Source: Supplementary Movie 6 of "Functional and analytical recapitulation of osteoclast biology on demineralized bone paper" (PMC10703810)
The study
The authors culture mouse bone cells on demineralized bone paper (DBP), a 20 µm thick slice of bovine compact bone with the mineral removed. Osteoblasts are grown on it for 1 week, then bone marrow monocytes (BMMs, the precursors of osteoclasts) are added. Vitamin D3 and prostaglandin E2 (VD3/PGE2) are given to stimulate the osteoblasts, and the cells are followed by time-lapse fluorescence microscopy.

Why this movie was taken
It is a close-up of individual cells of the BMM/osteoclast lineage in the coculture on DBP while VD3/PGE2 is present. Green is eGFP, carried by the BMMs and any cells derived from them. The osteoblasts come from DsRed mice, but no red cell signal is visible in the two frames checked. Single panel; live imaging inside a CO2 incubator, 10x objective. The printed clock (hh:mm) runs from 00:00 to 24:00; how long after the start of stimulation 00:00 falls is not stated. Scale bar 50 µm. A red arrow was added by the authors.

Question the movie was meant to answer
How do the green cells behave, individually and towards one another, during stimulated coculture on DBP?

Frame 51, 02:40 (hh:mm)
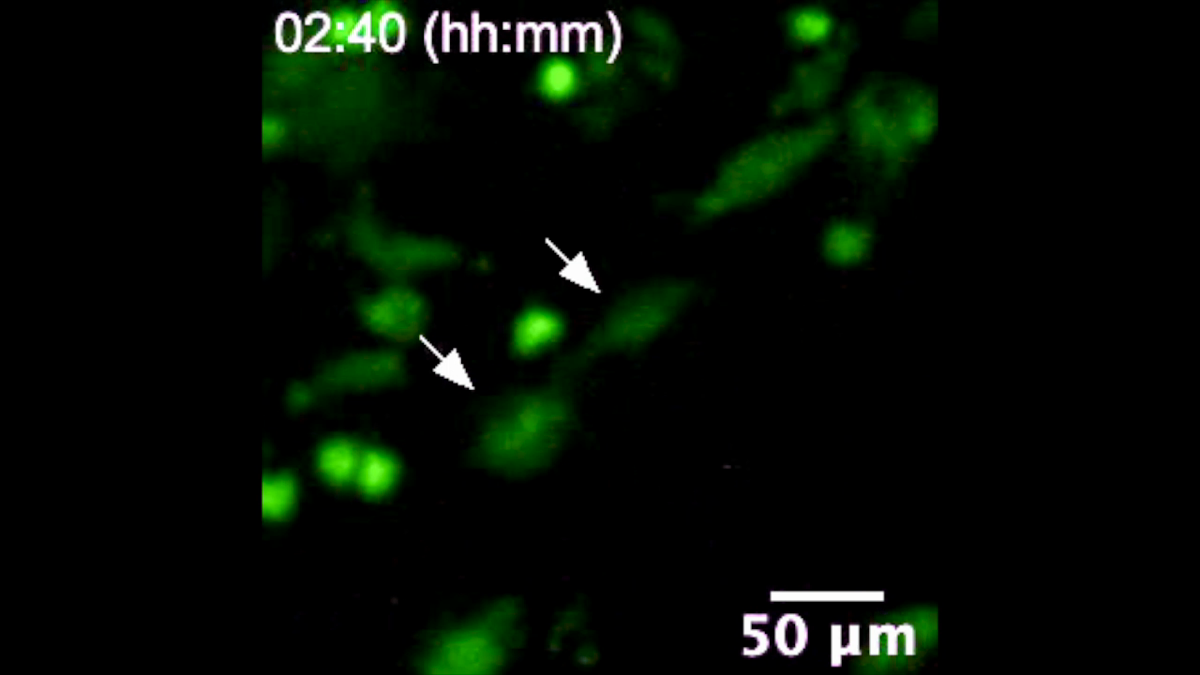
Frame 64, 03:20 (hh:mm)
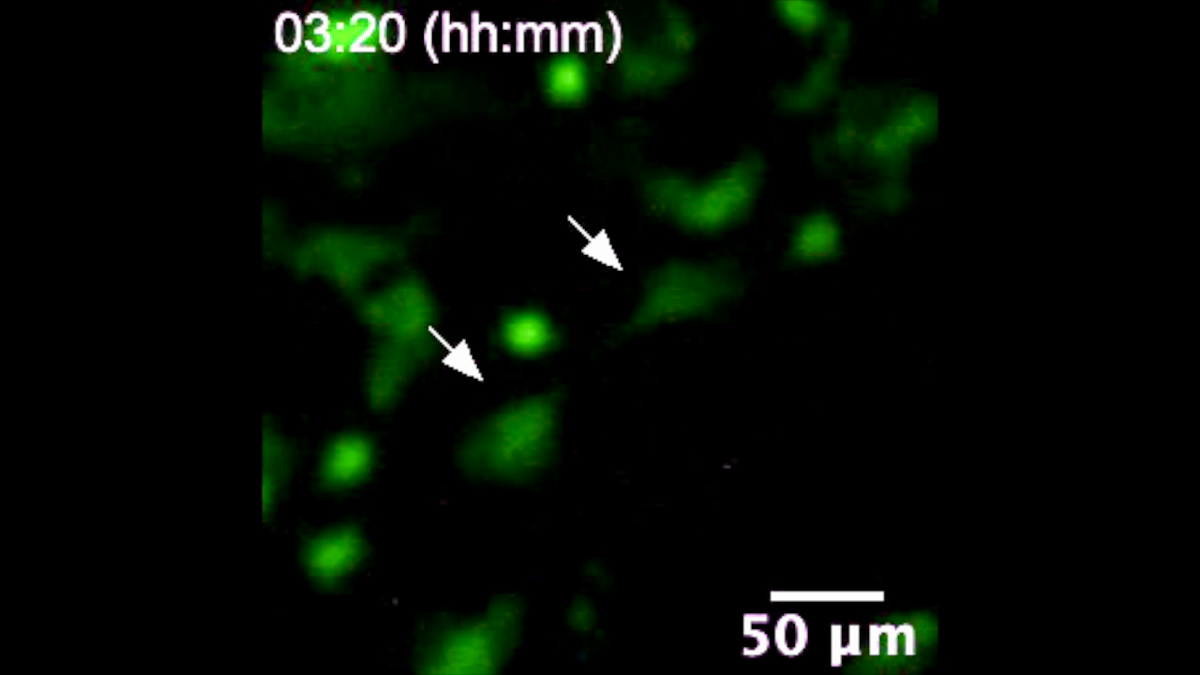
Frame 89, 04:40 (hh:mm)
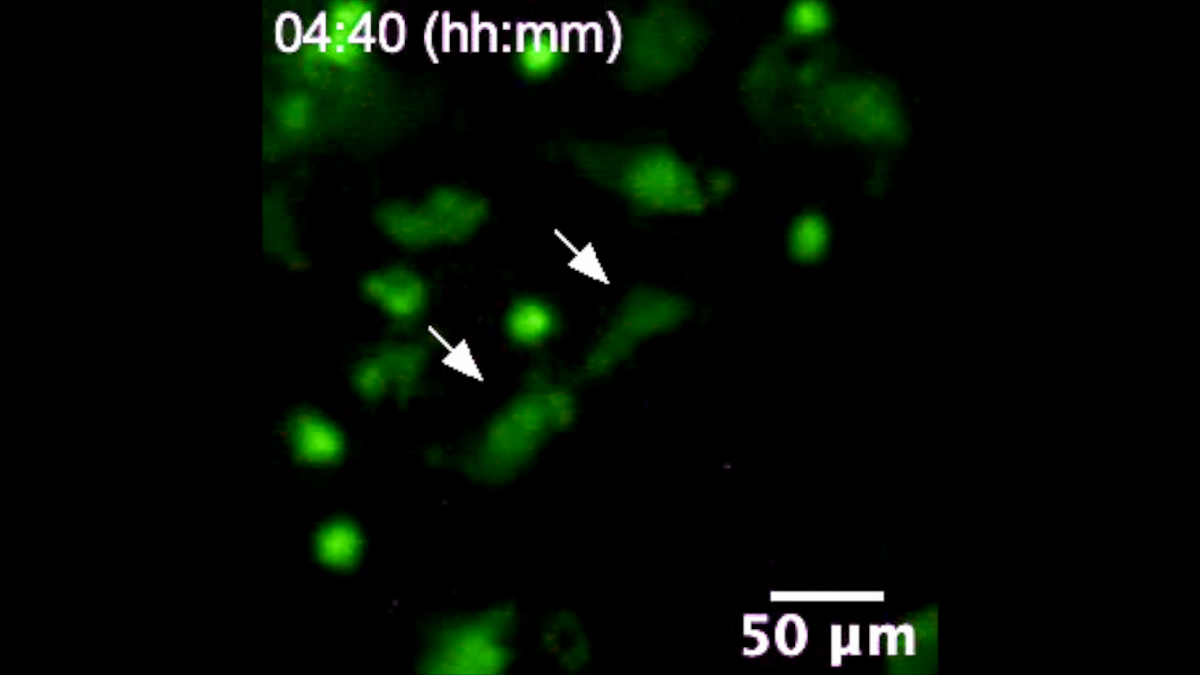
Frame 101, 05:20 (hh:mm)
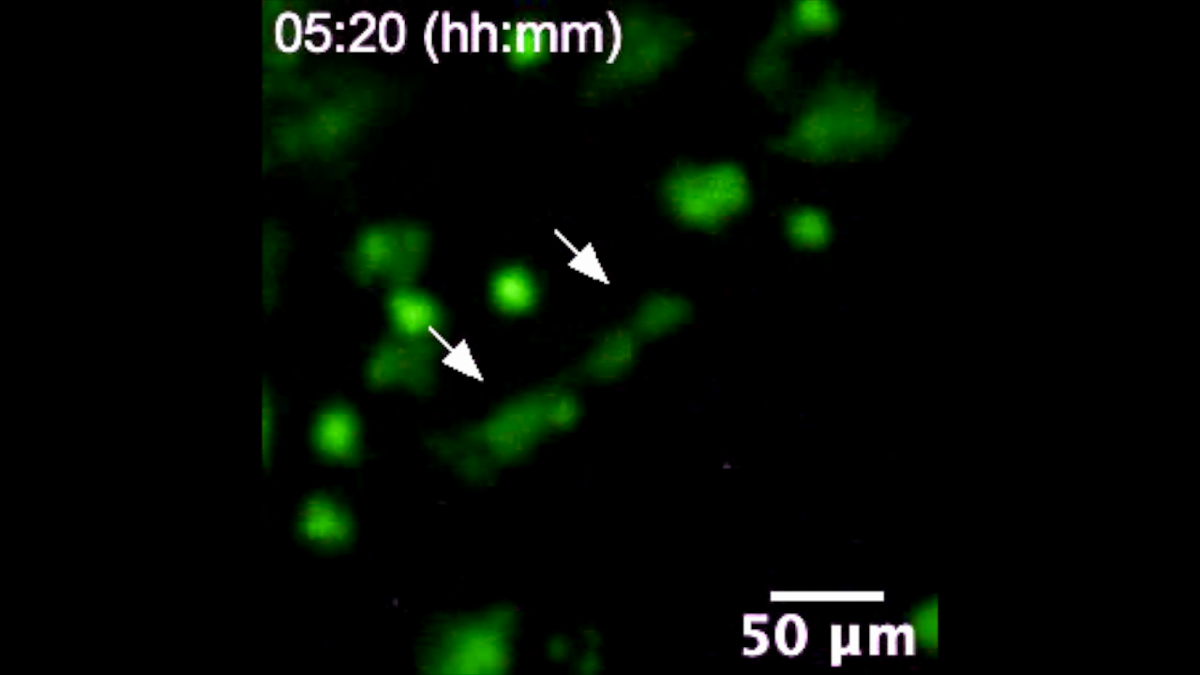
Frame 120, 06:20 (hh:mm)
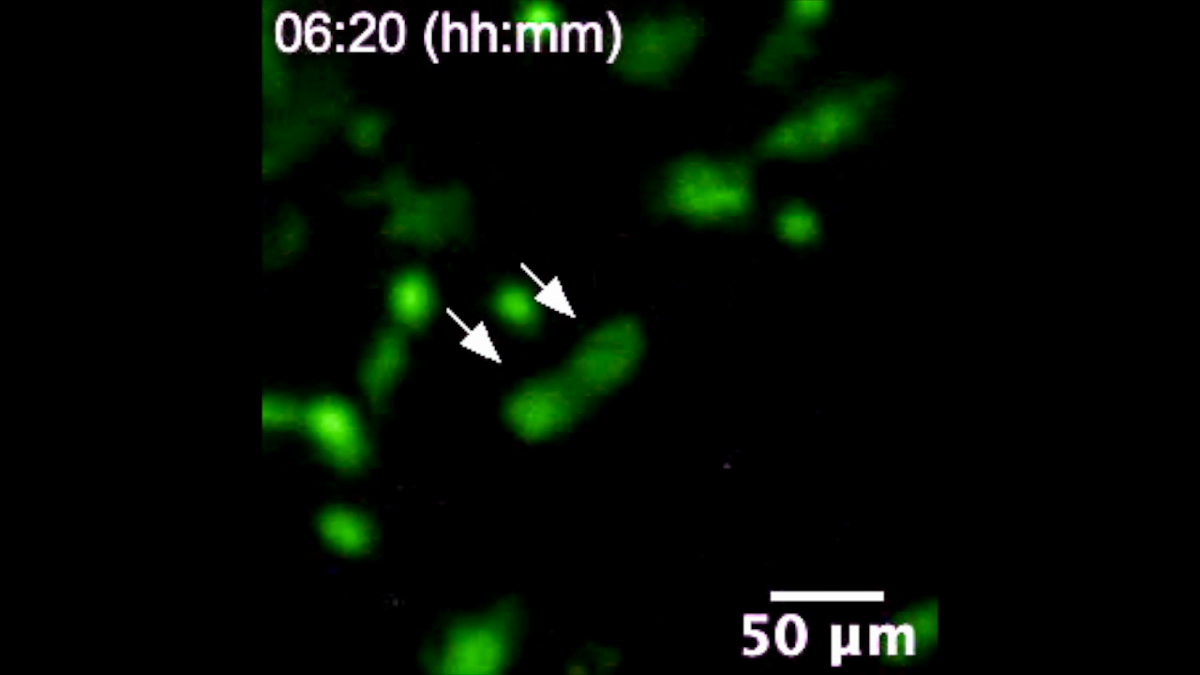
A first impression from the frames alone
Elongated precursors, and two fusion candidates, share one long axis, as if the bone matrix guides them. Seen: at 02:40 the spindle cell, the broad cell and the stretched precursor, which are not all touching, lie with their long axes nearly parallel. At 06:20-08:40 and again at 17:40-20:20 the merged cell, the distant two-lobed body and the spread cell at the far edge repeatedly take a similar axis. The first pair closed its gap along this axis, and the third precursor reached the merged cell from the same general direction. Exceptions are visible: the migrating precursor turns across the axis around 04:00, and the two dim neighbours often lie across it (19:40-20:20). Established: compact bone has lamellar collagen, and cells can align to aligned fibres or to an aligned cell layer beneath them. Inference: the collagen of the demineralized bone paper, or osteoblasts aligned on it, may steer precursors along tracks and so bias who meets whom. The notes treat meetings as chance or chemoattraction and do not consider the substrate.

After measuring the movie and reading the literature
Some osteoclast-forming cells line up on bone sheets
On a thin sheet of demineralized bone, osteoclast-forming cells in one part of the view stretch out along a shared direction, probably that of the collagen or the bone-forming cells on it, but neither the cause nor any effect on which cells fuse can be shown here.

Three tests limit this finding. Movie 6 carries no collagen or osteoblast signal after display scaling, so its axis cannot be compared with the matrix. In Movie 4, the stimulated culture that has a plastic control, large green cells on bone paper were not more aligned than on plastic at any of six times, and plastic was the more aligned at two. And fusions are too few to have a measurable direction.

What is seen is a regional order among osteoclast-forming cells. The file has 73 real images. Followed as tracks, 14 of 23 elongated cells lie within 20 degrees of a 30-degree line, where about five would by chance; R=0.57, and p=0.002 remains without the central merged lineage. The order sits on the right, 11 of 15 tracks, against 3 of 8 on the left, a split made after looking. The time windows named are no more aligned than the rest. Cells also move more along this line than across it, 1.66-fold overall, but with no effect on the left and none provable in round cells; an extending cell shifts its own centre along its length, so motion adds little independent support.

The best companion evidence is Movie 5, after drug withdrawal, with mature osteoclasts instead of precursors. On bone paper 13 of 15 large green cells lay within 20 degrees of the osteoblast axis at the start (5 of 15 on plastic, against the same angle), and bone paper exceeded plastic at four of eight times. Order fades later. Movie 10 is weak. Plastic panels sometimes reach R=0.3-0.4, so weak order means nothing here.

Guidance by collagen, or by osteoblasts that themselves follow it, remains the likeliest cause of the aligned part (about 70%), chiefly because it is independently reported. The source paper shows aligned osteoblasts and, without comment, parallel green cells in Figure 6B; its reply to referees defers orientation effects. The supplementary figures viewed describe no alignment. A 2024 paper on the same platform, PMC11235081, states that osteoclasts on vertical bone paper align along collagen and are rounder on transversal paper. The main inference is therefore already known.

The remaining idea, that guidance decides who meets and fuses, is untested. The first pair lay on a 35-44 degree line from time zero and closed unsteadily, 92, 81, 71, 89, 76, 58 micrometres; another partner came at a different angle. Imaging fibres together with precursor paths and fusion axes on vertical, transversal and random collagen would test it.

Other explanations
1. Small field and repeated counting of few long-lived cells (about 20%): for it, left-side disorder, fragmented tracks, a post hoc split, Movie 4 failing its control; against it, p=0.002 without the merged lineage and Movie 5.
2. Pairs touching end to end make their own axis (contributes to part of the signal): the pair line was 35-44 deg before contact and a merged body inherits it; it does not explain aligned cells that are not merging.
3. Imaging or segmentation artefact (under 10%): arrows masked; cumulative phase-correlation shift 17 and 21 px over 24 h, frame-median motion removed. The axis differs between movies (about 30, 75, 171 deg). But plastic panels also give some order (Movie 4 TCP R=0.30, p=1e-4; R=0.41; Movie 5 TCP R=0.40 once), so R near 0.3-0.4 in these movies is not evidence.
4. Osteoblast layer instead of collagen: inseparable here, since osteoblasts follow the collagen.
5. Chemoattraction: may draw the pair together; unlikely alone to align distant cells (inference).

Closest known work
Nearest, opened in passages: PMC11235081 (JBMR Plus 2024), same DBP and VD3/PGE2 coculture. SAME: osteoclasts on vertical DBP are elongated and aligned along collagen, rounder on transversal DBP; osteoblasts follow fibres; resorption is 80% trench on vertical, 35% on transversal. DIFFERENT, and what would be left as new: live alignment and motion of precursors before fusion, and any preferred fusion axis; neither was found in the passages read, and neither is established here.
PMC10703810 (source, opened): osteoblast alignment only.
Not opened, search extracts only: PMC5018837 (nanotopography regulates cell fusion, nanorods); PMC4048669 and PMC6221100 (osteoclast fusion-partner selection); PMC5394287 and PMC5662575 (contact guidance in other settings).

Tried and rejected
Fibre or osteoblast background in Movie 6 by minimum and 20th-percentile projections: clipped to black. Whole-movie cell-frame statistics: repeated counting, replaced by tracks. Round small cells as a shape-independent motion test: 8 steps from 4 tracks, uninformative. Movie 7: nuclei at 172 deg, R=0.64, 36 nuclei in the first frame, not significant later; green-object list includes arrow shapes at 135 deg; the osteoclast and its daughters show no common axis. Movie 10 (DsRed osteoclasts): control side R=0.09-0.30, OS680 side mostly non-significant. Movie 1, a z-stack, viewed in one frame. Movie 4 first counted as a modest repeat from threshold-dependent R=0.17-0.51; withdrawn after the control comparison. Fusion direction in Movies 4 and 5 not attempted at that resolution.

